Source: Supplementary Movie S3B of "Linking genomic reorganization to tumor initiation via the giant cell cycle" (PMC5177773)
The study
The authors give human ovarian cancer cell lines one overnight dose of paclitaxel (500 nM), a drug that disables the mitotic spindle, return them to regular medium, and follow the surviving polyploid giant cancer cells by live imaging for up to about a month.

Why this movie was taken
It follows a multinucleated giant cell of the Hey line, recorded from day 19 according to the matching figure. The cells carry histone H2B fused to a red fluorescent protein (mCherry; called RFP in the supplement), which marks chromatin and nuclei, and α-tubulin-EGFP, which marks microtubules and the spindle. This is a single-panel version showing only the red channel; the companion movie S3A includes the green tubulin. Cell outlines and spindles are therefore not visible here. Frames are 10 min apart, total 27.3 h; no clock is printed. Scale bar 50 µm.

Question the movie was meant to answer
What happens over time to the individual nuclei of a multinucleated giant cell after paclitaxel treatment?

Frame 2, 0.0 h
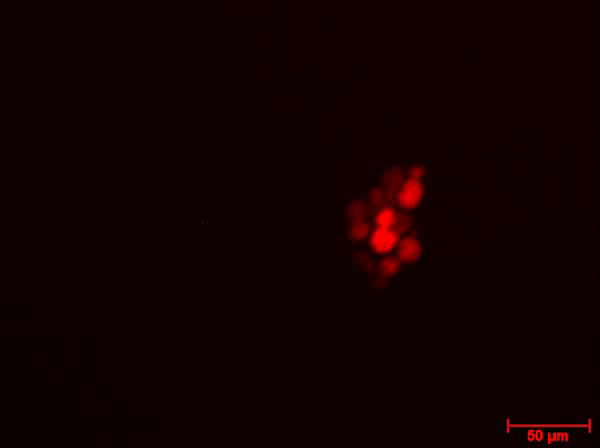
This Hey giant cell carries its genome in many separate packets. It is a survivor of paclitaxel, which stabilises microtubules so that the spindle cannot segregate chromosomes. In other cells treated this way, mitosis stalls and the cell then slips back into interphase undivided, with nuclear envelopes re-forming around scattered chromosome groups. Repeated rounds of replication without division can then raise the DNA content further. That is probably how this cell arose, though its history precedes the movie.

H2B-mCherry is built into nucleosomes, so it shows chromatin. It reveals about a dozen rounded bodies, from a few micrometres to roughly 15 µm across, packed into a cluster about 75 µm long. Their smooth outlines and lack of visible chromosome arms or plates suggest that they are in interphase, each within its own envelope. Two of the brightest touch in the centre, and a small body abuts the large nucleus at one end; a still frame cannot tell budding, fusion or simple overlap apart. The wide range of brightness may reflect unequal chromatin content or compaction, but nuclei out of focus would also look dim.

The question is whether these nuclei share one fate, such as entering mitosis together or dying, or whether they behave individually by dividing, fusing, fragmenting or leaving in daughter cells. Without tubulin or a cell outline, cytoplasmic division can only be inferred from how the nuclei separate.

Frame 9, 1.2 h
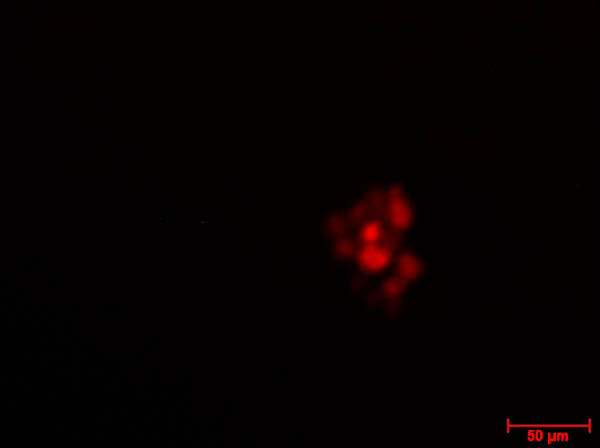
The giant cell stays in interphase, with its nuclei shifting position rather than dividing. All the main nuclei can be followed from frame to frame as smooth, rounded bodies, and none condenses into chromosomes, forms a plate or breaks up. The cluster moves about 10 µm while keeping its arrangement, as expected if the nuclei share one cytoplasm, although stage drift could add to this shift.

The nuclei also spread apart slightly. The large central nucleus and its neighbour on the side now sit about 22 µm apart centre to centre, up from about 16 µm, and the bright central pair is a little more distinct, which weakens the idea that those two are fusing. The cell is probably flattening or reshaping, with microtubules, motors and actomyosin repositioning the nuclei, but none of that machinery is visible here.

Most nuclei look dimmer and softer-edged together, which points to focus loss or bleaching rather than chromatin loss.

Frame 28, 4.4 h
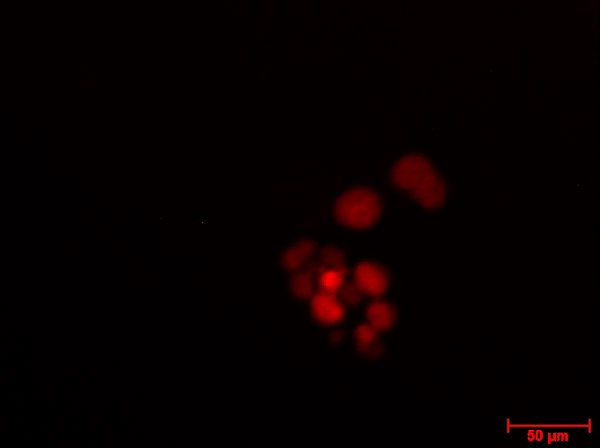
One mitosis takes place at the edge of the cluster and probably splits two ways, while the resident nuclei stay rounded and in interphase. A bright, plate-like bar of H2B-mCherry lies over the edge nucleus by about 2.8 h. At 3.2 h a bright bar stands clear beside it, and by 3.4 h two curved masses lie about 24 µm apart with the edge nucleus between them. By 4.4 h these are smooth, decondensed nuclei about 40 µm apart, one round and one two-lobed. They soon carry equal amounts of H2B-mCherry, as expected from a bipolar spindle. The lobed shape may come from an envelope re-forming around curved anaphase chromatin.

The edge nucleus keeps its place among its neighbours and roughly its earlier H2B signal, so it looks like a resident that the division overlay, not a third product.

The mother nucleus is hard to trace. The field's total H2B signal rises by over 40% as the daughters emerge, so her chromatin had been partly hidden, out of focus or clipped in brightness over the cluster. In a shared cytoplasm, Cdk1 usually drives nuclei into mitosis together. The companion recording of the same cells shows far less tubulin-EGFP around the daughters than in the giant cell, and a bright dot, perhaps a midbody, between them. The dividing nucleus therefore probably had its own cytoplasm, either budded off earlier or in a neighbouring cell.

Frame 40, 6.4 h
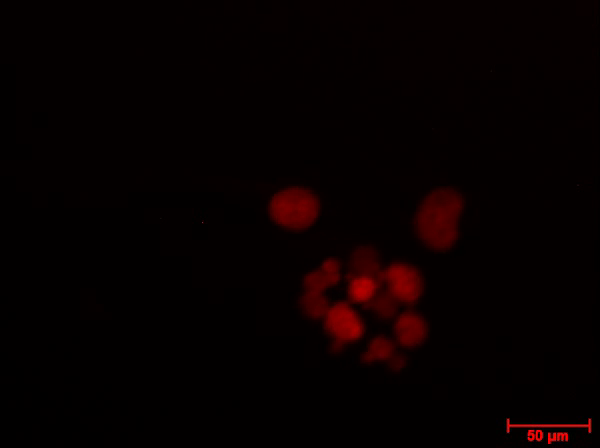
The two outlying daughter nuclei now travel independently, strengthening the case that cytokinesis put them in separate, crawling cells. They stay about 40 µm apart until 5.0 h, then diverge steadily to nearly 90 µm, about 35 µm/h, too much for stage drift, which would move everything together. Actomyosin-driven migration after post-mitotic respreading probably carries them, though a thin cytoplasmic bridge could remain unseen.

The lobed nucleus turns by roughly a right angle and its cleft softens into a kidney shape. It behaves as one nucleus inside one envelope, perhaps rounding up as its chromatin decondenses.

The edge nucleus that lay beneath the division instead moves about 16-20 µm along with the bright central nucleus, keeping its place among the others. That fits a resident nucleus of the giant cell's cytoplasm and not a product of the division. The other clustered nuclei remain in interphase and spread around dark gaps; the central pair widens from about 18 to 24 µm, arguing further against fusion.

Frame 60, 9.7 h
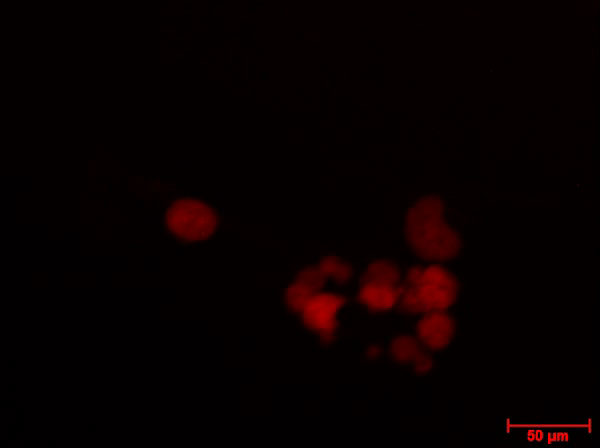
The giant cell is probably spreading or being pulled lengthwise, without dividing. Its nuclear cluster stretches from about 77 to 105 µm and opens into two groups, and the bright central pair parts further, from about 23 to 35 µm. No nucleus forms a plate or resolves into chromosomes, so this is nuclear movement within interphase, not segregation.

The nuclei deform under this rearrangement. One of the bright pair turns from oval to concave and pointed, its hollow facing the central gap; a vacuole, a centrosome array or cytoskeletal tension could be shaping it. Several small nuclei crowd against the large nucleus at the opposite end, though overlap does not prove fusion. A micronucleus-sized body separates from its neighbour, by budding or by drifting apart.

The round daughter nucleus travels about 65 µm until 8.5 h, then stalls, consistent with a separate crawling cell. The lobed one barely moves, nearly meets the advancing cluster and becomes more deeply indented, so I was too confident that it had become an independent migrating cell and was rounding up.

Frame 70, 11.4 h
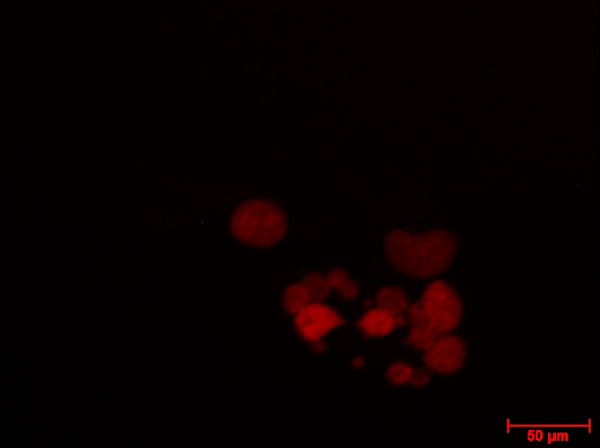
The giant cell remains in interphase, and its bright central nuclei now look as if they are under tension along a common axis. They stay about 37 µm apart, yet each tapers to a point facing the other across the gap. A stretched chromatin bridge left by an earlier failed segregation could do this, as could cytoskeletal pulling; no continuous strand is clear. The hollow of one nucleus has largely given way to a teardrop, which makes my suggestion of a vacuole less likely. Tiny bodies become visible beside its partner, perhaps micronuclei, although sharper focus could also reveal them.

The round daughter nucleus turns back, moving about 40 µm steadily toward the cluster, and looks rounder and somewhat larger. A separate crawling cell could reverse this way, but so could one retracting on an unseen bridge. It may be enlarging by nuclear import or simply flattening. The lobed nucleus shifts and turns but keeps its broad notch, so its shape has outlasted mitosis by hours.

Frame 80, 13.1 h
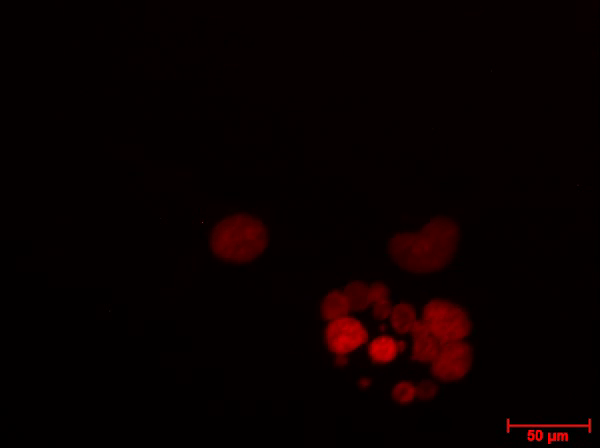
The giant cell is relaxing its earlier stretch, and its nuclei round up as they draw together. The cluster shortens from about 110 to 92 µm, and the bright central pair closes from 37 to 25 µm in two steps, with a pause near 32 µm. Relaxing actomyosin tension or a detached cell edge could explain this; the cell body is not visible. The two tips disappear at different times: one nucleus is rounded by about 12.2 h, while its partner stays teardrop-shaped until at least 12.7 h. A single chromatin bridge snapping should release both together, so local cytoskeletal pulling now looks more likely, although a slackening bridge remains possible.

At the opposite end, two large nuclei press together but keep distinct outlines, so this is crowding, not shown fusion. No nucleus condenses for mitosis.

The round daughter nucleus moves about 15 µm and its gap from the cluster widens, so my retracting-bridge idea weakens in favour of a separate crawling cell. The lobed one stays notched and near its place.

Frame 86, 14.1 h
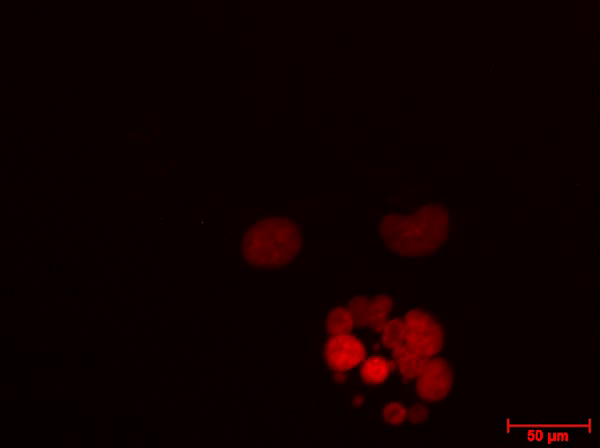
The giant cell continues to draw in, so its nuclei gather into a compact, nearly round group while remaining in interphase. The cluster shortens from about 92 to 79 µm as the large nuclei at one end move inward about 15 µm, and the bright central pair closes from 25 to 21 µm. This fits actomyosin contraction or retraction of a spread cell edge, though neither is visible. The crowded nuclei overlap more but keep rounded outlines, with no chromosome condensation. The two large nuclei that were pressed together now part from about 23 to 29 µm centre to centre, so they were touching and not fusing.

The lobed daughter nucleus moves about 11 µm away from the cluster as the cluster recedes, widening their gap from roughly 5 to 23 µm. Its independent movement supports a separate cell again, although its notch persists. The round daughter turns back about 20 µm toward it, probably by crawling; an unseen bridge remains possible.

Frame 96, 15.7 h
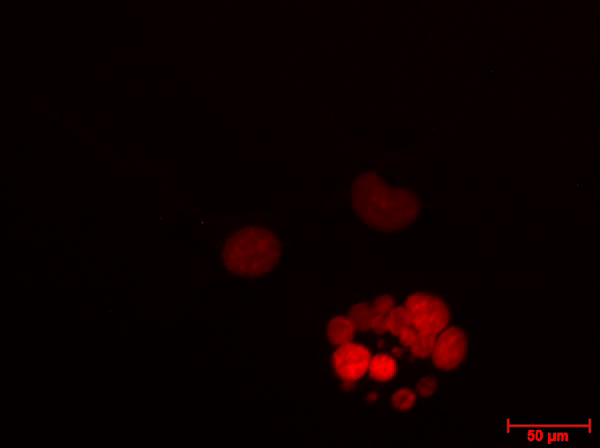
The giant cell's nuclei now turn as one group, the best evidence so far that they share one cytoplasm. Large nuclei, small nuclei and the bright central pair all swing the same way, by roughly 20–28°, at a fairly steady pace. The outlying nuclei do not follow, which rules out stage drift. Dynein pulling on a common microtubule array could drive this, or the whole cell may be pivoting on its attachments; a tightly adherent clump could also turn together.

The giant cell is also loading its nuclei with more H2B-mCherry. The cluster's total signal rises by about 17% in this interval, while each daughter nucleus holds steady, so imaging conditions cannot explain it. Higher expression of the reporter, with or without DNA replication, would do this.

The drawing-in has largely ended: the cluster stays about 80–85 µm long, and the bright pair now nearly touches but keeps separate outlines. A micronucleus-sized body that abutted the smaller bright nucleus lies apart from about 14.9 h, by budding or by overlap ending. No nucleus condenses for mitosis.

The lobed daughter nucleus moves about 25 µm farther from the cluster while turning the opposite way, strongly favouring a separate crawling cell. The round one reverses again, moving about 13 µm away.

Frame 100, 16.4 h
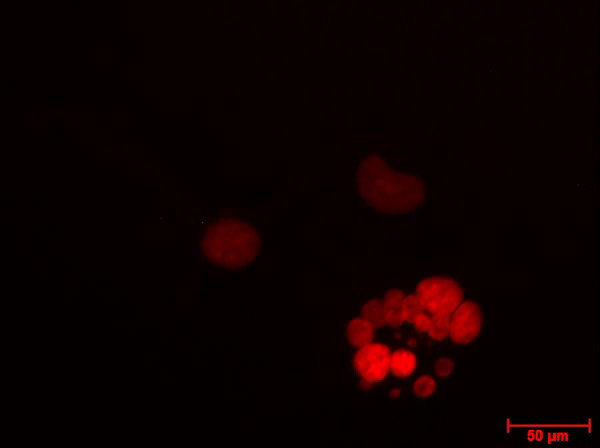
The giant cell keeps turning and now also shifts, with its nuclei carried as one set in interphase. Large nuclei, small nuclei and even the tiny bodies in the central gap hold their relative places as the group rotates about 10–14° and moves roughly 13 µm. Such coherent motion fits a shared cytoplasm, with the whole cell crawling or pivoting, or its microtubule array rotating. Part of the shift may be stage drift, but the rotation cannot be.

The bright central pair stays about 19 µm apart with a clear boundary, so contact has not led to fusion. The largest nucleus also separates more clearly from the small ones beside it, as expected if they only overlapped. Nuclear chromatin stays finely textured, without condensation or breakdown.

The round daughter nucleus moves away, widening its distance from the lobed one from about 87 to 104 µm, mostly in the last 20 minutes. That further weakens the retracting-bridge idea. The lobed nucleus keeps its notch.

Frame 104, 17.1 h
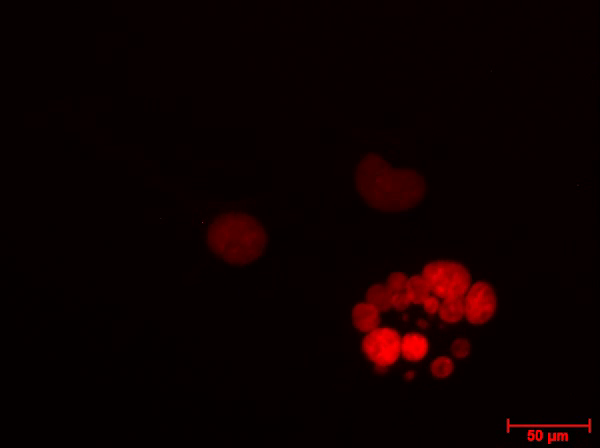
The giant cell is probably crawling: its nuclei travel together about 13 µm, mostly after 16.6 h, while the lobed daughter nucleus moves less than about 2 µm. That contrast shows the shift is not mainly stage drift, and it narrows the gap between the cluster and the lobed nucleus from about 39 to 29 µm. The turning slows to around 5°, so pivoting seems to be giving way to translation, probably driven by actomyosin.

The cluster lengthens modestly, from about 82 to 88 µm, with the small nuclei on its far side moving farthest. The cell is therefore probably starting to spread again, without rearranging its contents. The bright pair stays about 19 µm apart with its boundary intact, and the tiny bodies persist in the gap.

All nuclei remain in interphase. Some smaller ones show a dark centre ringed by H2B-mCherry, perhaps a nucleolus excluding chromatin. The notch in the lobed nucleus persists.

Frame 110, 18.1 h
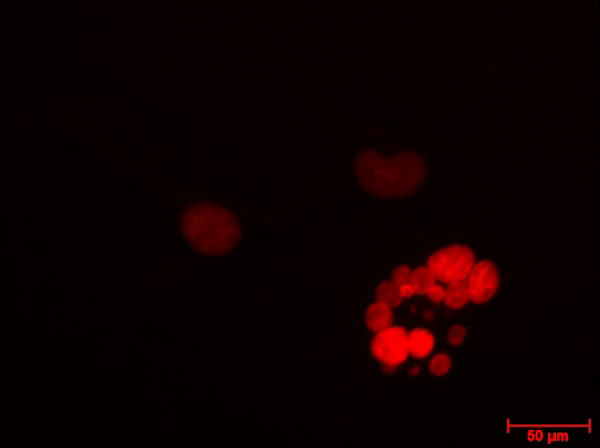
One small nucleus in the giant cell compacts abruptly and loses its envelope barrier while most of its neighbours stay intact. At 17.1 h it is a dim, textured body roughly 12 µm across beside the central gap; within 20 minutes a brighter body about 8 µm wide occupies its place and persists, ending as a ring with a dark centre. In the companion recording of the same cell, this nucleus first excludes tubulin-EGFP, as an intact nucleus does, and its tubulin-free hole vanishes in the same ten minutes as the compaction begins. That points to envelope rupture followed by chromatin collapse, as is known for micronuclear envelopes in other cells (PMC6465242). It forms no plate and does not split, so mitosis is unlikely.

The companion also shows the pale nucleus next to it filling gradually with tubulin from about 17.3 h, without compacting, so a second envelope is probably leaking.

The giant cell is also narrowing: nuclei on opposite sides of the gap close steadily from about 61 to 49 µm, while the long axis lengthens slightly and turns about 10°. Uneven actomyosin tension probably now reshapes the cell as well as turning it, so its contents are being rearranged modestly.

The bright pair remains distinct. The round daughter moves about 17 µm farther away; the lobed one turns, its notch now nearly symmetrical.

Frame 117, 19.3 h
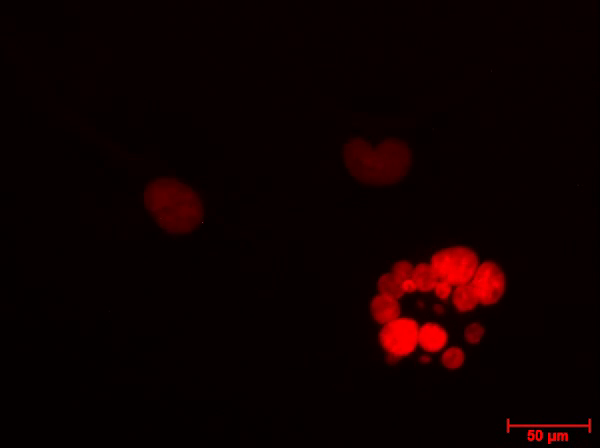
The giant cell rounds out again, so the narrowing I described earlier was a reversible shape change rather than a lasting rearrangement. Nuclei facing each other across the central gap move apart from about 49 to 59 µm, mostly between 18.3 and 18.9 h, while the large nucleus and the bright pair at opposite ends draw roughly 8 µm closer. Shortening on one axis with widening on the other suggests that cortical actomyosin tension, or grip on the substrate, is shifting around the cell.

No nucleus enters mitosis, and the bright pair remains distinct. The small compacted body persists as a ring about 8 µm wide, with no further shrinkage or fragmentation and no compaction of its neighbours. That argues against rapid degeneration and for a stably collapsed nucleus. In the companion recording, neither it nor the pale nucleus beside it fully excludes tubulin again, so neither envelope has visibly been restored.

The two daughter nuclei continue away from the cluster, the round one by about 27 µm and the lobed one by about 11 µm, mostly after 18.6 h. The cluster shifts the opposite way, which fits separate crawling cells. The lobed nucleus's notch sharpens again, as if still mechanically held.

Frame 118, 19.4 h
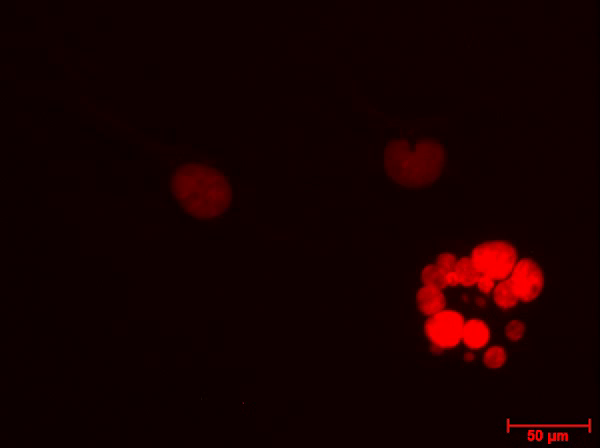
The giant cell barely changes in this ten-minute step, and its nuclei stay in interphase. The whole cluster and the lobed daughter nucleus jump about 23–28 µm in the same direction, and the round one jumps about 19 µm. Such a shared jump is almost certainly stage or field repositioning, not crawling. Within the cluster, spacings change by only a few micrometres. The bright pair stays about 19 µm apart and the tiny bodies remain in the central gap. The compacted small body is still in place, but its ring is harder to resolve against its neighbours, probably through overlap or brightness.

Relative to the cluster, the round daughter nucleus moves roughly 10 µm farther away, consistent with continued independent crawling, while the lobed one holds its distance.

The lobed nucleus does change shape: its broad V-shaped notch closes to a narrow slit as its width falls from about 40 to 37 µm. Its lobes have probably been pushed together by cytoskeletal forces or rotated in view; the nucleus has neither split nor lost its cleft.

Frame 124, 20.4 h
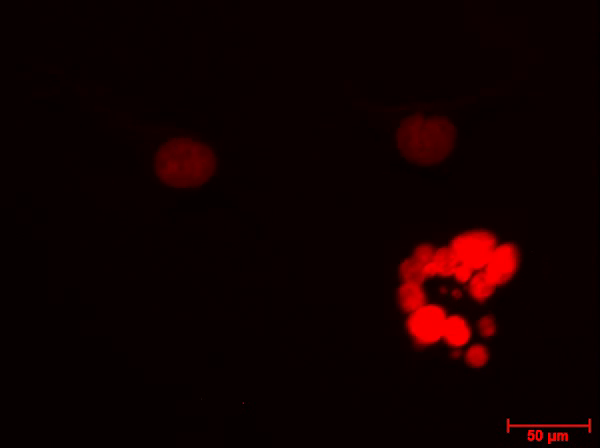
The lobed daughter nucleus nearly loses its notch while remaining one interphase nucleus. The cleft first reopens to a broad V, lasting until 19.9 h, so the slit I noted at 19.4 h was a transient pinch. It then becomes shallow, leaving only a thin seam by 20.4 h. This speed and reversibility suggest a fold held by cytoskeletal force, perhaps around a centrosome, rather than a fixed mitotic defect; a tilted view could also hide it. As it closes, the nucleus moves one way while the cluster shifts another, ruling out shared stage drift.

The round daughter reorients, its long axis ending nearly crosswise, and its distance from the lobed one grows from about 130 to 147 µm, consistent with crawling.

The giant cell reshapes slightly: its cluster narrows by about 4 µm and lengthens by about 5 µm, mostly late. No nucleus visibly enters mitosis. The bright pair stays about 18 µm apart, and its blurrier boundary reflects softer focus and saturation, not fusion; the compacted body cannot be judged for the same reason.

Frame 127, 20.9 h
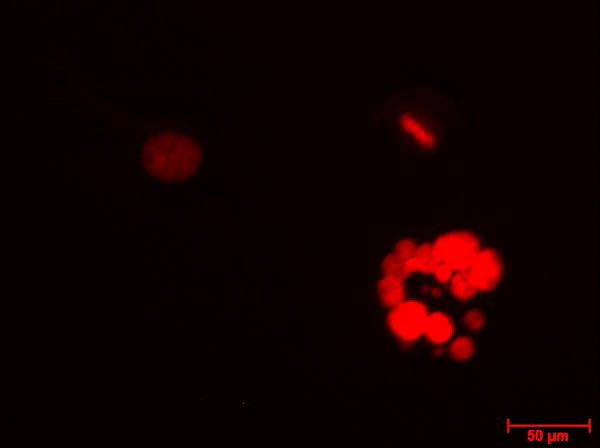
The lobed daughter cell enters mitosis and aligns its chromosomes within about 20 minutes. Its nucleus is still round at 20.6 h, with bright H2B-mCherry beside the remaining cleft. By 20.8 h the smooth boundary is gone and condensed chromatin forms irregular clumps, as in prometaphase; by 20.9 h it forms a compact bar about 26 µm long. A faint H2B-mCherry haze around it is probably unincorporated histone released by envelope breakdown. My 20.4 h reading of a simple interphase fold needs revising: the notch's closure may have been early prophase remodelling.

A single straight plate suggests a bipolar spindle, and the bar at 2.8 h did probably split two ways, but a multipolar plate can look straight from the side, so the outcome is open. Such fast alignment implies working spindle microtubules. This second mitosis, about 18 h after the first, shows that the lobed nucleus still cycles.

The round daughter and giant cell stay in interphase, strongly supporting separate cytoplasms without shared Cdk1 activity. The cluster keeps its arrangement; all three groups shift 7–11 µm similarly, probably largely stage drift.

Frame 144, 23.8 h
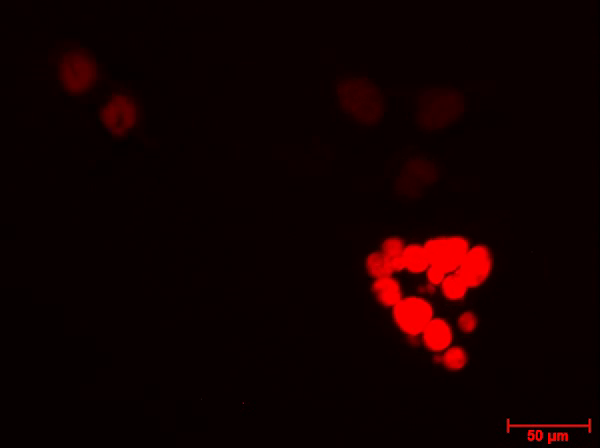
Both outlying daughter cells divide, but by different geometries, while the giant cell's nuclei stay in interphase. The lobed daughter's plate swings round by 21.4 h, gains a side arm at 21.6 h, and by 21.8 h three curved H2B-mCherry masses lie apart. They decondense into large, dim nuclei, one two-lobed, now roughly 43-56 µm apart. My suggestion of a bipolar spindle was therefore wrong: this is a three-way segregation, probably tripolar, perhaps from extra centrosomes. The three nuclei hold about 42, 33 and 26% of the mother's H2B-mCherry, so they inherit unequal genomes.

The round daughter enters mitosis after 21.4 h, nearly an hour behind its sister. Its plate persists from about 21.8 to 23.3 h, perhaps held by the spindle checkpoint, then yields two nuclei with equal H2B-mCherry about 36 µm apart, along a line perpendicular to the plate. That fits a bipolar spindle, so tripolar error is not fixed across the lineage. In the companion recording, weak tubulin outlines show each mitotic cell rounded up on its own, then pinching into three and two bodies, so cytokinesis at least begins.

The giant cell's cluster becomes more triangular, but its bright pair stays about 19 µm apart, so multinucleation persists beside cycling descendants.

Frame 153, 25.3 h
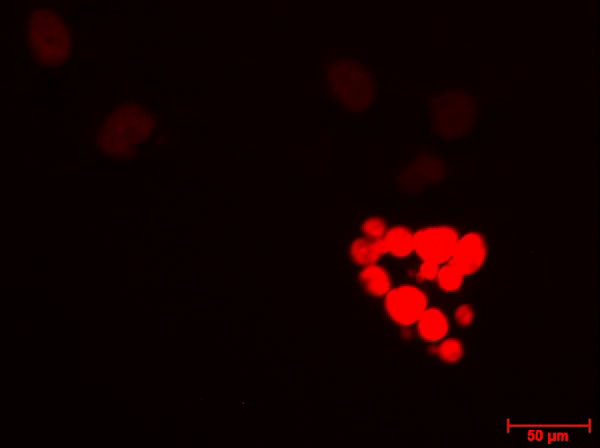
The round daughter's two progeny complete mitotic exit and move apart, so cytokinesis probably succeeded. Their H2B-mCherry becomes larger and dimmer as chromatin decondenses and nuclei flatten, and their spacing doubles from about 37 to 74 µm. One is now a smooth oval. The other had a dark centre at 23.8 h; this opens into a crescent by 24.0 h and persists as a kidney-shaped notch. Chromosomes gathered in a ring around a spindle pole, then enveloped, could do this. A notch after an apparently bipolar division repeats what happened at the first division, so lobing does not require tripolar segregation. A faint speck beside it may be a micronucleus.

Among the three progeny of the lobed daughter, one moves away from the other two, mainly between 24.0 and 24.6 h, while those two remain about 40 µm apart. They could be separate cells or share a cytoplasm.

The giant cell spreads modestly, its cluster widening from about 76 to 82 µm. All its nuclei remain in interphase, with no fusion shown.

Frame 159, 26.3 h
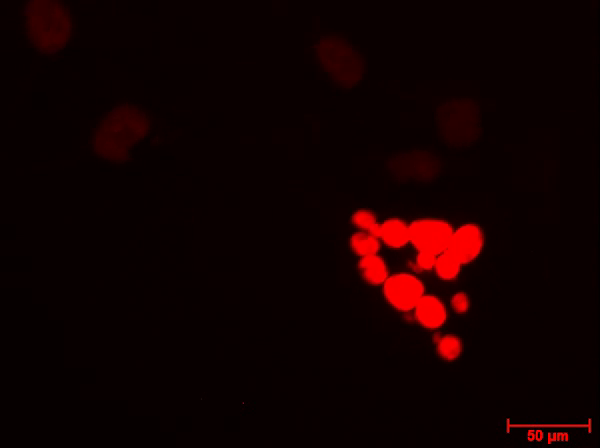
The giant cell lengthens without dividing, and its contents pull apart locally at one end. The bright central pair moves about 8 µm toward the nuclei across the gap, while the terminal nucleus beyond it lags, widening its distance from the nearer bright nucleus from about 19 to 25 µm. The tiny body beside that terminal nucleus travels with the main group, mainly after 25.8 h, so it is probably a separate micronucleus, not a bud. Uneven adhesion or actomyosin tension could explain the lag. The bright pair stays about 20 µm apart, unfused, and all nuclei remain in interphase.

Among the lobed daughter's progeny, one moves farther away, while the other two stay 38–40 µm apart and turn about 18° around each other. That modestly favours a shared cytoplasm or residual bridge, though two neighbouring cells could do the same.

The round daughter's progeny separate slightly, from about 74 to 79 µm. The kidney-shaped nucleus keeps its notch, now sharper, and the faint speck beside it persists, supporting a micronucleus.

